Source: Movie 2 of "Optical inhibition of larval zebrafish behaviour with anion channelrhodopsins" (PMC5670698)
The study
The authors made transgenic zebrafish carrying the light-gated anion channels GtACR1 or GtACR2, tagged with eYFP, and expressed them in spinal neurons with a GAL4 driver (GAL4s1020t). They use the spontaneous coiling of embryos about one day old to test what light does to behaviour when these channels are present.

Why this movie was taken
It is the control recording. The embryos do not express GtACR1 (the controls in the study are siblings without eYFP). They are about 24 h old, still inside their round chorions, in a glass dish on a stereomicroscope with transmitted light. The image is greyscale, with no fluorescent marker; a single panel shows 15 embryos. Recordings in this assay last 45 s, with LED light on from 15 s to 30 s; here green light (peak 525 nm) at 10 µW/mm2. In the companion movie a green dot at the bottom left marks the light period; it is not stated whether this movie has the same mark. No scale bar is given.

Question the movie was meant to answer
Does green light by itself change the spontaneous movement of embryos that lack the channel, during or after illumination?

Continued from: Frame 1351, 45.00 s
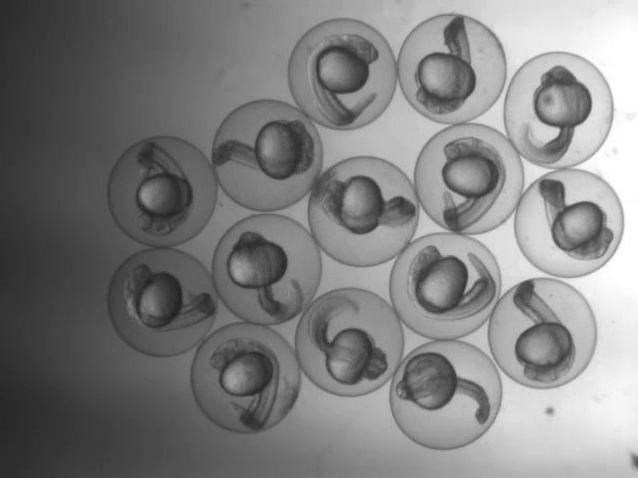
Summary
Each embryo's young spinal circuit generates its own rhythm. In zebrafish generally, pacemaker interneurons and motor neurons, electrically coupled, depolarise together, axial muscle on one side contracts, and the trunk then recoils. Here most coils take about 0.5 to 1.5 s, after which embryos stay still or turn slowly inside the chorion, probably settling passively. Some events have two or more steps, up to four alternating bends in the lower-right embryo (36–37.8 s). Onsets are staggered: 25 in the 15 s before the light, with all 15 embryos firing, 13 in the 15 s of light, from 12 embryos, and 19 in the 15 s after. At light onset (dot on by 15.07 s), only one embryo moves, and its coil began at 14.7 s. New coils start from 15.3 s and continue through the light. At light-off (dot gone by 30.07 s), only the already bent lower-right embryo moves clearly. Coiling then runs at baseline pace to 35.7 s, slows (35.7–41.3 s) and becomes dense (41.3–42.9 s). No arrest, shared startle or collective rebound appears.

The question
The movie answers it partly. It clearly shows that this green light neither stops nor synchronises coiling in embryos without the channel: postures hold across 15.00–15.10 s and 30.00–30.10 s, while separate embryos start coils at 15.3, 17.3, 19.1, 23.1, 25.6 and 29.7 s. In the companion movie, by contrast, eight of 15 GtACR1 embryos start moving at 15.3–15.7 s, none starts again until light-off, and all 15 move between 30.5 and 31.1 s. In the same window after light-off only three of these controls start. The early movement, arrest and rebound can therefore be credited to the channel. A modest change in rate remains unresolved. Light roughly halves the onsets relative to the preceding 15 s, and in other work light also reduced coiling mildly in opsin-negative embryos (PMC7170653). Yet this is one dish with one light period, the difference is near the edge of chance, and pace also fell at 35.7–41.3 s, long after the light. Many dishes with sham periods would settle that.

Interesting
First, the lower pace under light, with no onset from 19.1 to 22.2 s, the longest gap in the movie, might reflect mild suppression through a native opsin such as VALopA. Confidence is low to moderate, since chance is not excluded. Test it with repeated light and sham periods, several wavelengths, and VALopA mutants.

Second, burst intervals vary widely within one embryo: the lower central embryo's coils were about 22, 5, 3, 3 and 10 s apart. Its circuit may recover at variable speed, or fire probabilistically once recovered. Variability is fairly certain, its cause unknown. Longer recordings with calcium imaging or motor-neuron patch recording could test this.

Third, the lower-right embryo's run of four alternating bends exceeds the double coil known from about 24 h, which depends on glutamatergic synapses, with glycinergic inhibition limiting longer runs (PMC8492062). It may have immature inhibition or simply be older. The alternation is clear, its cause a guess. Compare staged siblings with and without strychnine or glutamate blockers.

Fourth, coils differ in strength. The left-hand top embryo coils four times (8.3, 13.3, 22.9 and 31.7 s), as often as most, yet returns to almost the same pose each time, whereas the central embryo coils three times and ends reoriented. Weaker contractions or tighter confinement by the chorion are likelier than fewer bursts. Confidence is moderate; compare siblings before and after dechorionation.

